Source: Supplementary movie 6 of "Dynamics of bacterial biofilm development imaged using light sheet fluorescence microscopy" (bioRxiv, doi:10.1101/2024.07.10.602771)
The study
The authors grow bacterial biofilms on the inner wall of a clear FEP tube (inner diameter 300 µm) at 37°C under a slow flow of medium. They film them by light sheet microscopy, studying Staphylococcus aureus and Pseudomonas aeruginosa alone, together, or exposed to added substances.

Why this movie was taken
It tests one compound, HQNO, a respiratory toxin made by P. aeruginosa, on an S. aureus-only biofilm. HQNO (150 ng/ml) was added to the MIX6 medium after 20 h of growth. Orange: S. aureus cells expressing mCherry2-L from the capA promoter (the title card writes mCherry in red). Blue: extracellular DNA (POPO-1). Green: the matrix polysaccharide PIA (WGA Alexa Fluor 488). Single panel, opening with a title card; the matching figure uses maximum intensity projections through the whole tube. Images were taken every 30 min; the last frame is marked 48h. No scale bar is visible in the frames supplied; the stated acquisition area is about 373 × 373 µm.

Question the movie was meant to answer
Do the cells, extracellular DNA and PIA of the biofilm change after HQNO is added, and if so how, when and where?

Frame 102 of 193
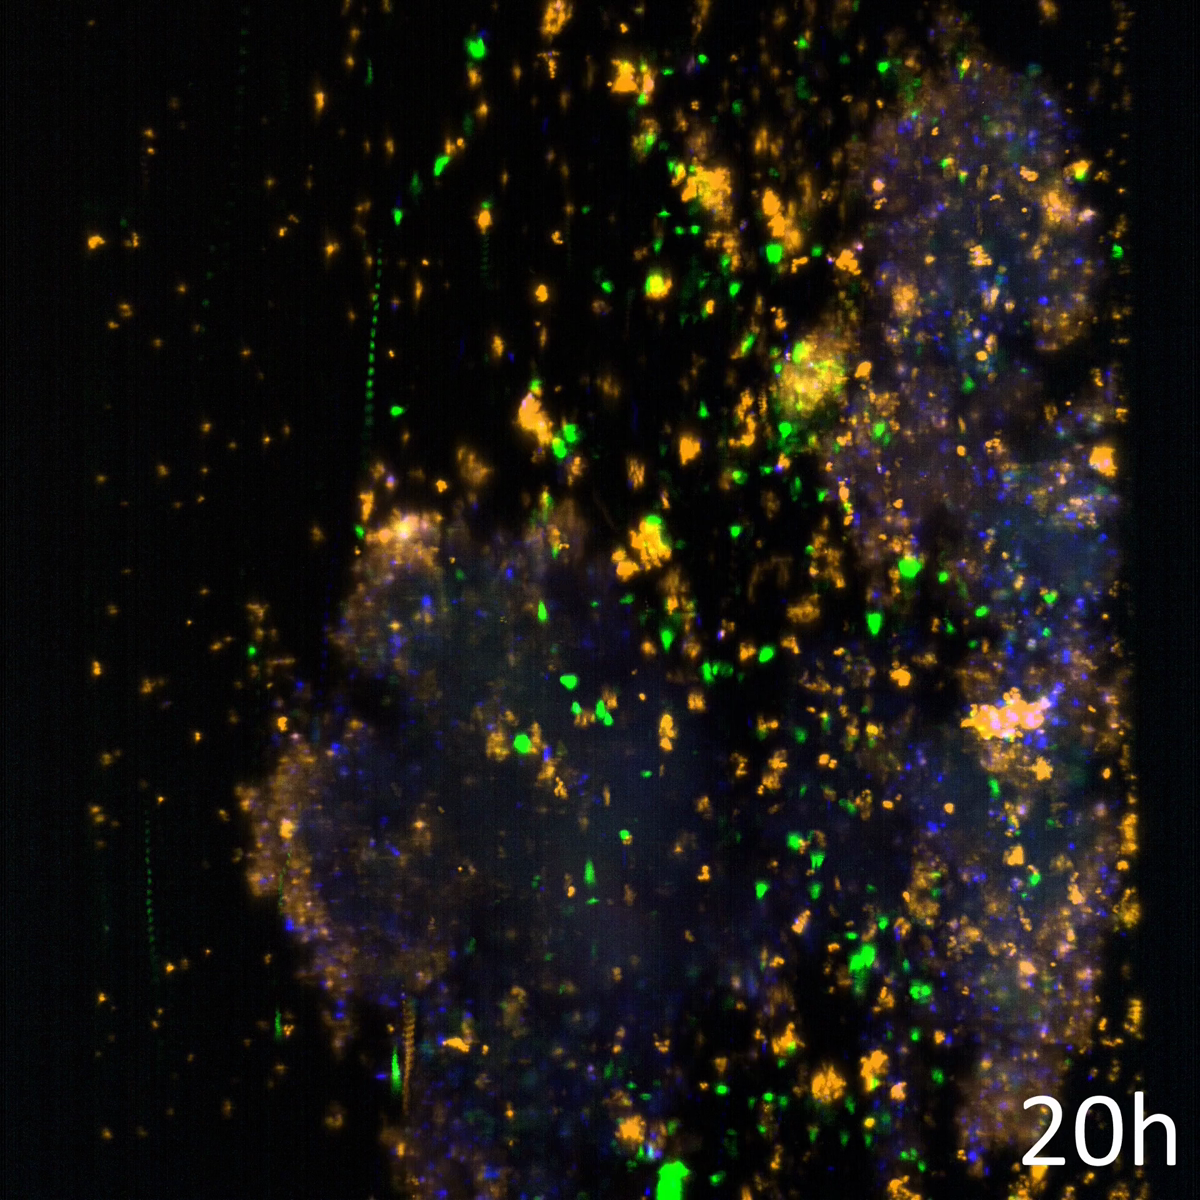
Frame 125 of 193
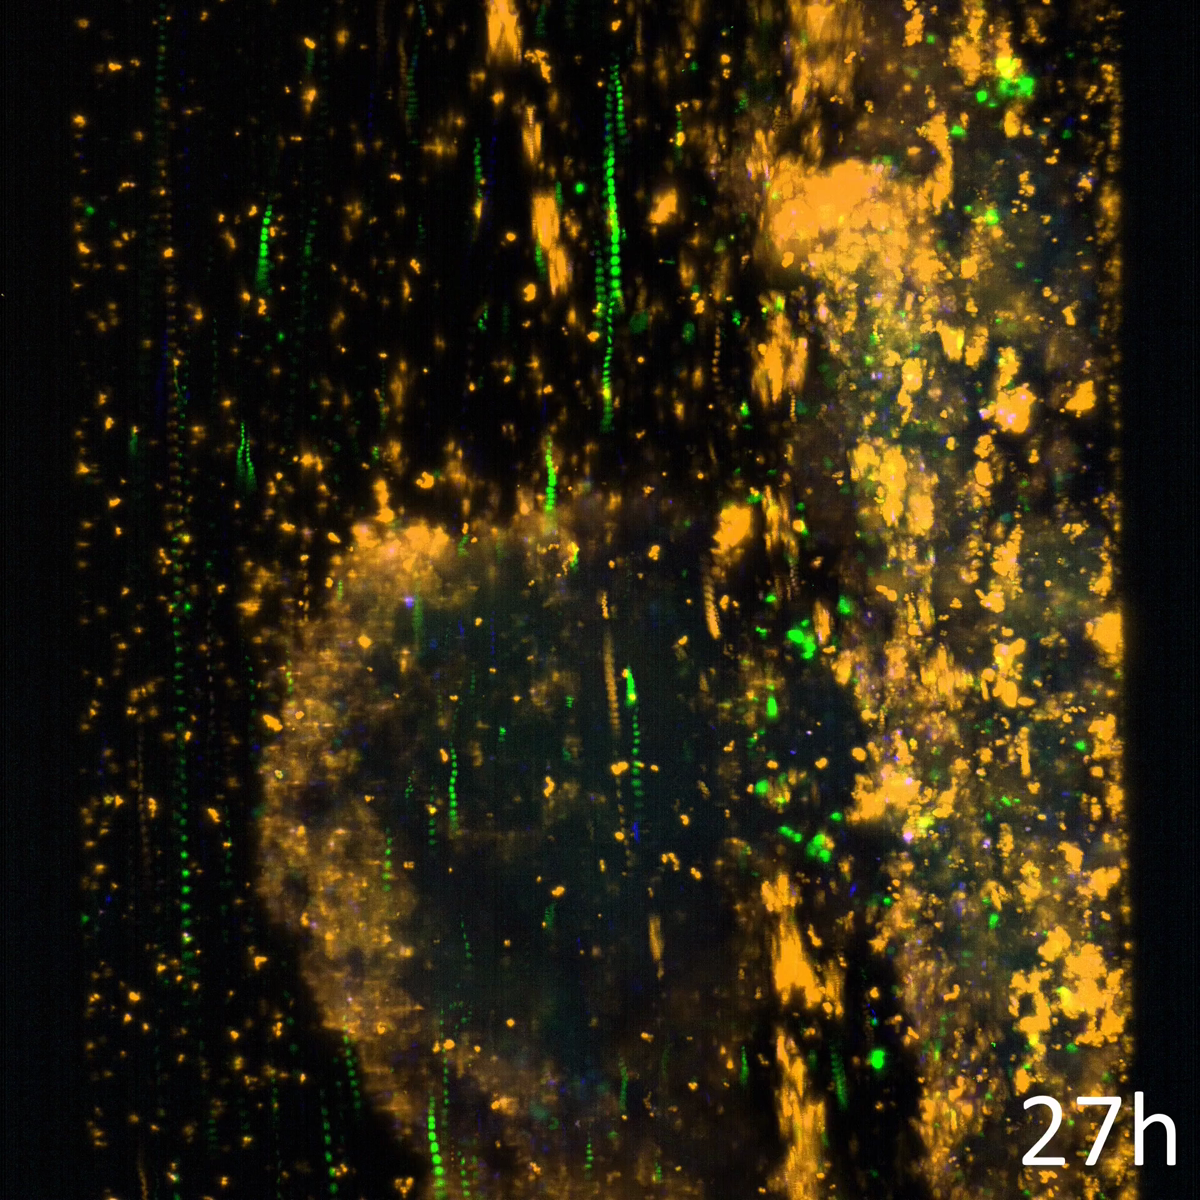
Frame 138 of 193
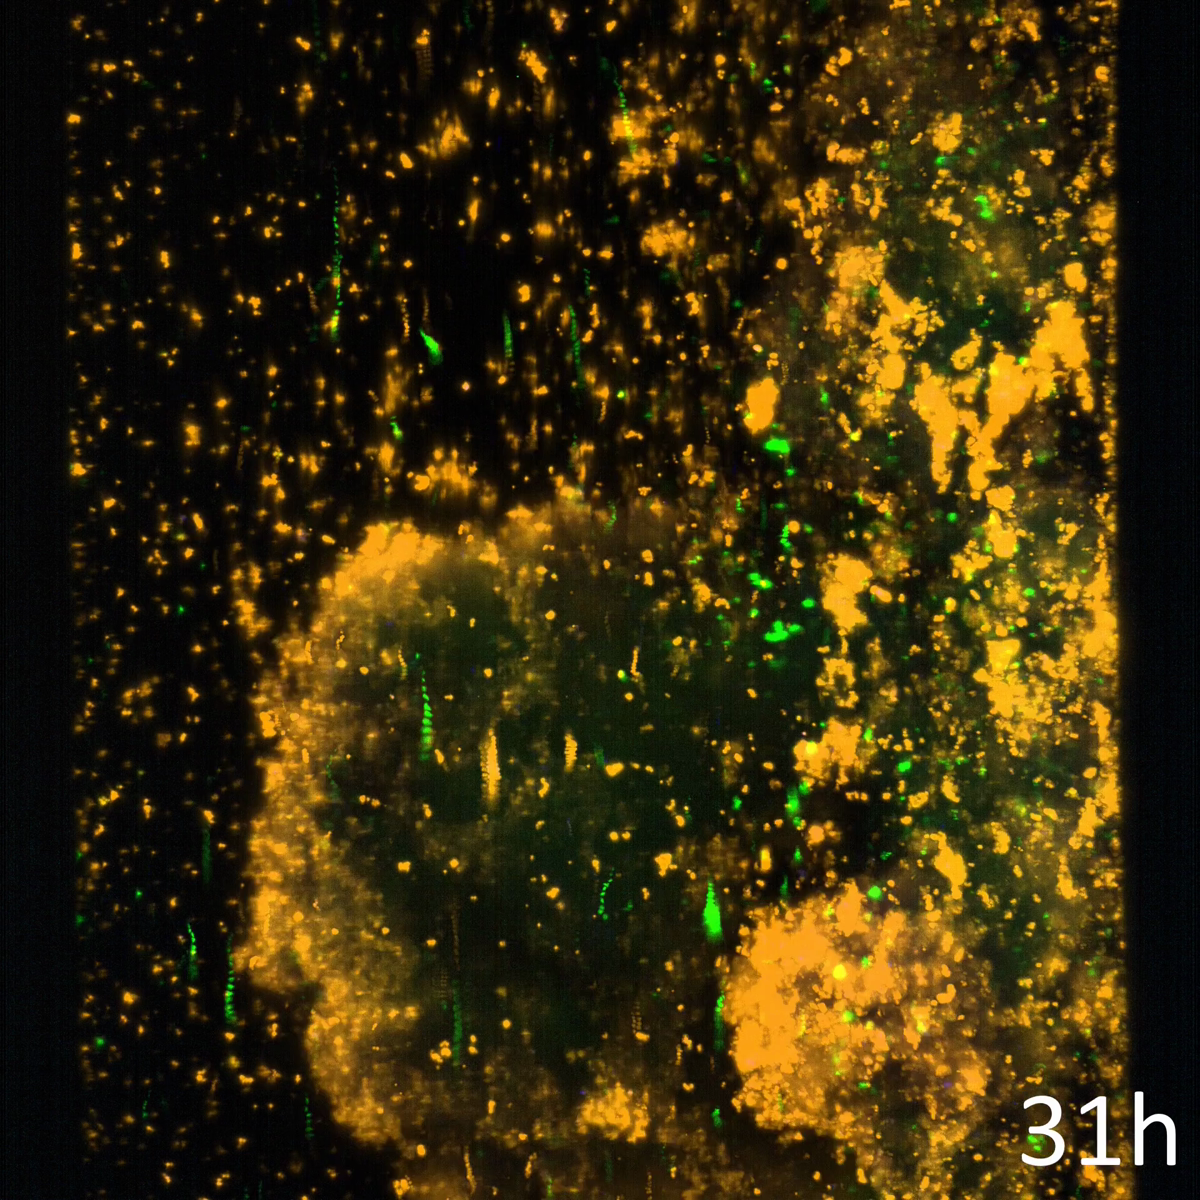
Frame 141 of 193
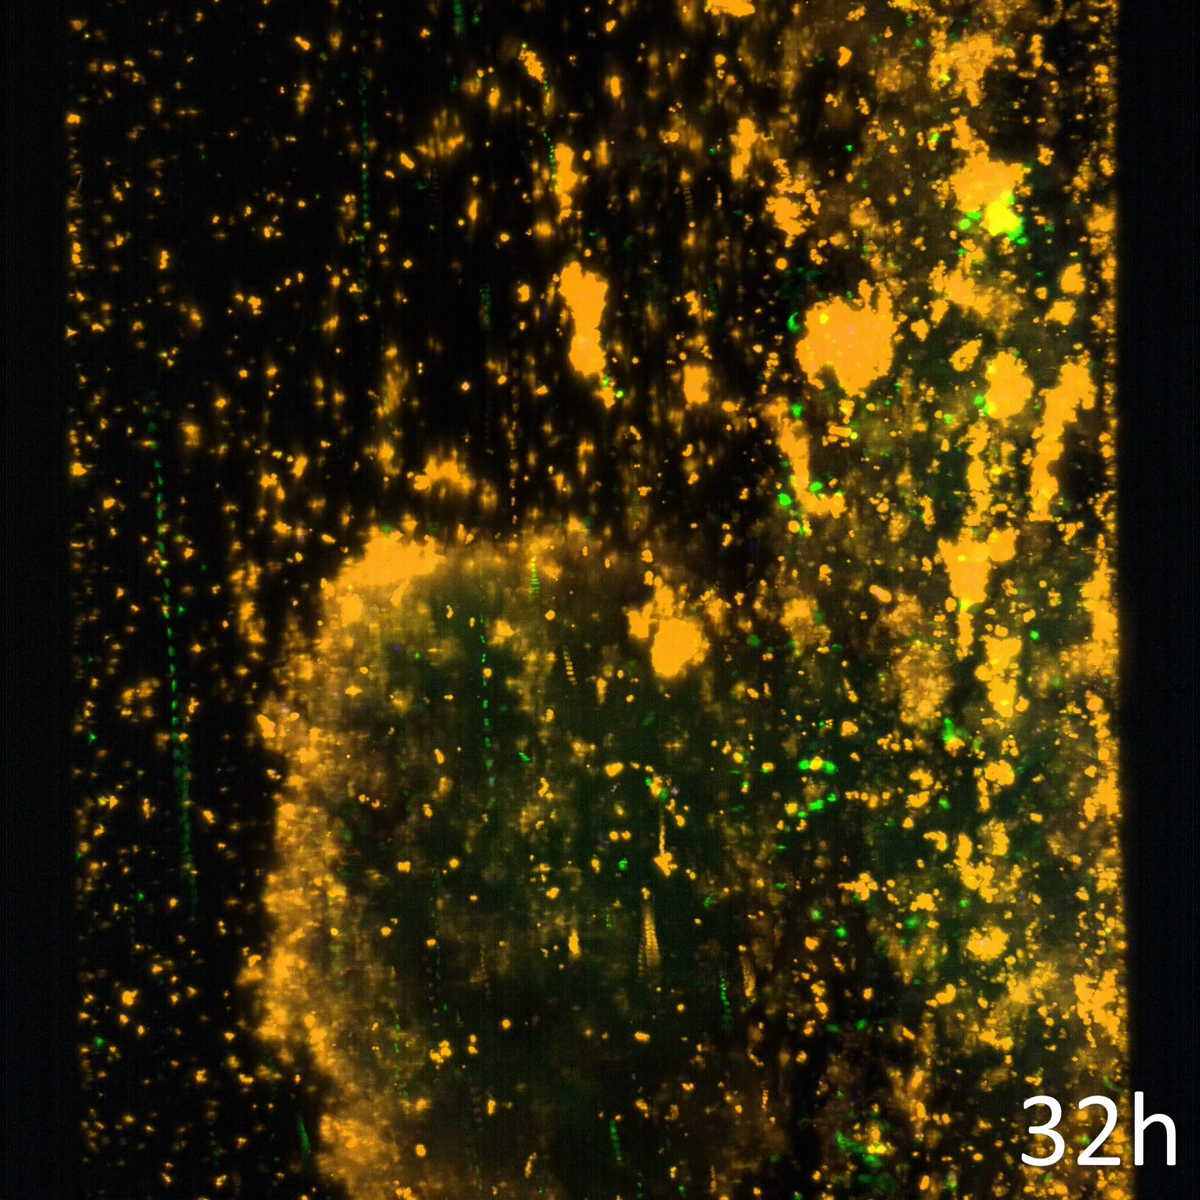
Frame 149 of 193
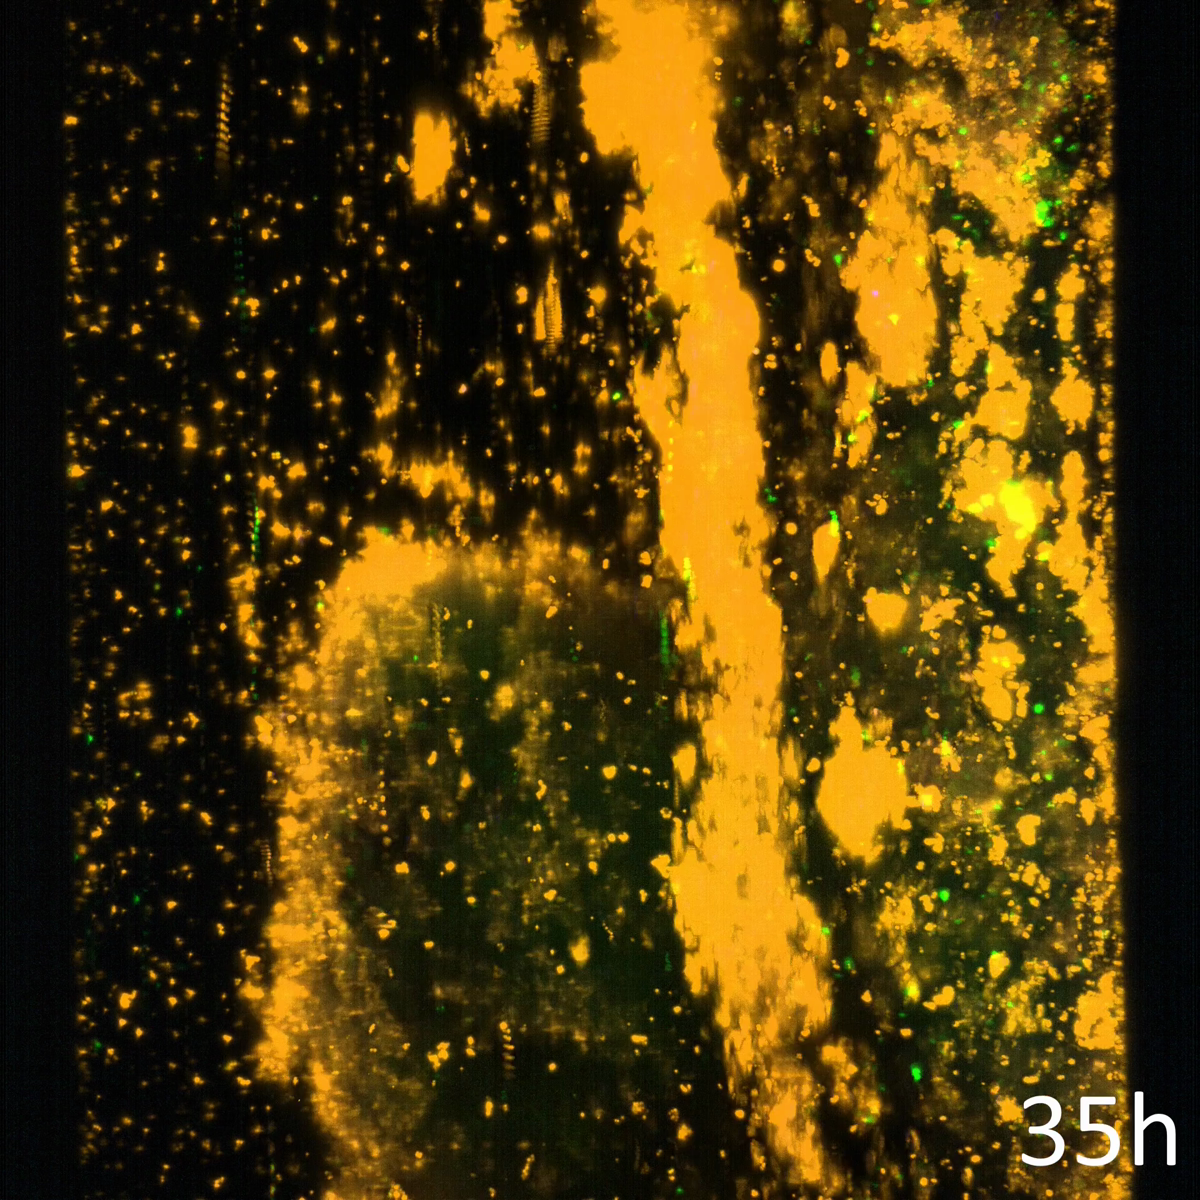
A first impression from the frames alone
Colonies jolt roughly every 5-5.5 h, before and after HQNO, as if the tube carries out a repeated mechanical test. The frames show sudden colony displacements near 15, 21, 26, 31, 37 and 42 h, several of them upstream and then recovered, while wall-fixed clumps stay in place. Division cannot move a colony tens of micrometres upstream in half an hour, and the tube edge shows no matching jump, so stage movement does not explain it. A timed flow interruption such as pump refilling or medium handling would fit (inference). Two points go beyond the notes. The schedule projects back to about 5 h, when a streak, a new wall clump and a new arm on the main colony appear, and forward to about 47-48 h, when drifting tracks become sparse and then surge. The 21 h jolt also falls on the expected beat, so it is confounded with the HQNO switch at 20 h. No clear jump is seen near 10 h, perhaps because colonies were smaller and stiffer. If confirmed, recoil size over time would measure biofilm compliance, and the jolts could cause part of the shedding.

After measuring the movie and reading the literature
Staph biofilms are jolted every five hours
In the HQNO recording soft S. aureus colonies shift suddenly six times about 5.4 hours apart, starting before the drug, and the three other S. aureus-only runs show similarly spaced jumps, which points to a repeating disturbance in the flow apparatus rather than to the drug, although no pressure or flow record exists to prove it.

What cannot be tested comes first: there is no pressure or pump record, and images are half an hour apart. The cause below is inference.

S. aureus colonies in this tube are soft bodies drawn slowly downstream. At certain moments the main colony's tail snaps upstream and then stretches out again. I reduced the file to 96 distinct images and tracked blocks of the main colony. Upstream movement is raised at 6 of 6 claimed dates: 15, 20.5, 26, 31, 36.5 and 42 h. Only 3 of 6 (15, 26 and 36.5 h) have a clear upstream median; 20.5 and 31 h are partial and 42 h is ambiguous. Wall specks stay still at 5 of 5 testable dates, so the stage is not responsible there. The fitted period is 5.37 h with 0.12 h scatter, after choosing events; an unselected permutation test gives p=0.010.

Other evidence goes against a perfect clock. The main colony does not jolt at 10 h, the early disturbance at 5.0-5.5 h is about an hour off the fitted beat, 47 h has no colony to test, and off-beat disturbances occur.

The rhythm begins before HQNO, so HQNO did not start it. All 3 other S. aureus-only runs, one untreated and two with conditioned medium, show abrupt jumps with fitted spacings of 5.2, 6.0 and 5.5 h. Their permutation p-values are 0.052, 0.003 and 0.49; the movie 1 fit depends on which of two close jumps is chosen, and no clear jump appears there where beats after 30 h are due. None of the 3 P. aeruginosa-containing movies shows a series.

A repeating hydraulic disturbance is the best explanation, about 75%. At the published rate one beat is 14.5 µl, which a falling waste drop or a pump-screw turn could supply; neither dimension is reported. Biofilm clogging elsewhere in the tube remains possible. Drifting-cell streaks gave no sign of a flow change at the beats.

The paper calls its pump smooth and its flow undamaging and reports no jolts in the passages, Fig. 1 or Fig. 8. Pump instability at low flow is known (PMC7231304). I therefore score this as an apparatus artefact. Its use is a warning: Fig. 8e's one-hour HQNO comparison appears to span a jolt, so rearrangement there should not be credited to HQNO.

A weak lead remains: 3 of 3 treated biofilms broke up 1 to 1.5 h after an assigned beat, a comparison made afterwards and without a test of cause. A pressure trace with faster imaging, or pulse-free flow, would decide.

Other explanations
1. Stage or tube slip: contradicted in the main movie at 20.5-42 h by motionless specks; about 3%. Untested by specks at 15 h and in the other movies; the movie 1 event at transition 39 includes a 5.6 µm sideways shift.
2. Cyclic clogging and release by biofilm elsewhere in the tube: about 10%. For: absent in the three P. aeruginosa-containing movies; periods vary. Against: similar spacing in tubes of different biomass.
3. Bubble release: about 5%. Against: regular spacing. No bubble was looked for specifically.
4. Manual handling or refilling, the first reader's suggestion: about 4%. Against: 0.12 h scatter over 27 h, similar spacing in other tubes. A single syringe is drawn.
5. Chance pattern or event selection: about 3%. For: several weak events, off-beat disturbances, 10 h missing. Against: permutation p=0.010 in the main movie and p=0.003 in the undiluted run.

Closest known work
Nearest opened: PMC7231304, which states that syringe-pump flow is commonly unstable because of low-speed step-motor vibration, especially at small flow rates. Same: apparatus-born flow fluctuation. Differs: no biofilm and no multi-hour period in the passages read. What is left: a roughly 5.4 h jolt in this particular dataset.
PMC6637047 (opened): shear stress, S. aureus microcolonies and detachment under steady pneumatic flow. Differs: no periodic recoil in passages read. It cites Rupp, Fux and Stoodley 2005 on viscoelastic S. aureus biofilms under fluid shear, which I did not open; by title it is the closest biological precedent.
Abstracts in search results only: PMC9544383 and PMC8352988 (models of biofilm deformation), PMC11735801 (B. subtilis pillars and streamers under flow).

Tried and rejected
Whole-field displacement in the main movie: too diluted by debris after 20 h; main-colony blocks used instead. Streakiness of drifting cells as a flow gauge: no clear change at the beats before break-up, so stop, reversal and surge cannot be separated; this test did not support a flow event. The 5 h projection: about 1 h off the fitted beat. The 47-48 h projection: no colony remains. Recoil as a compliance measurement: rejected, pulse strength unknown. Jolts as a cause of shedding: not measured. Movies 2-4: isolated jumps near transitions 59, 43 and 40 but no series, so the score can see a jump there; image lists for movie 2 included duplicates and spurious steps (111 images). The first scoring script returned nothing and was redone.

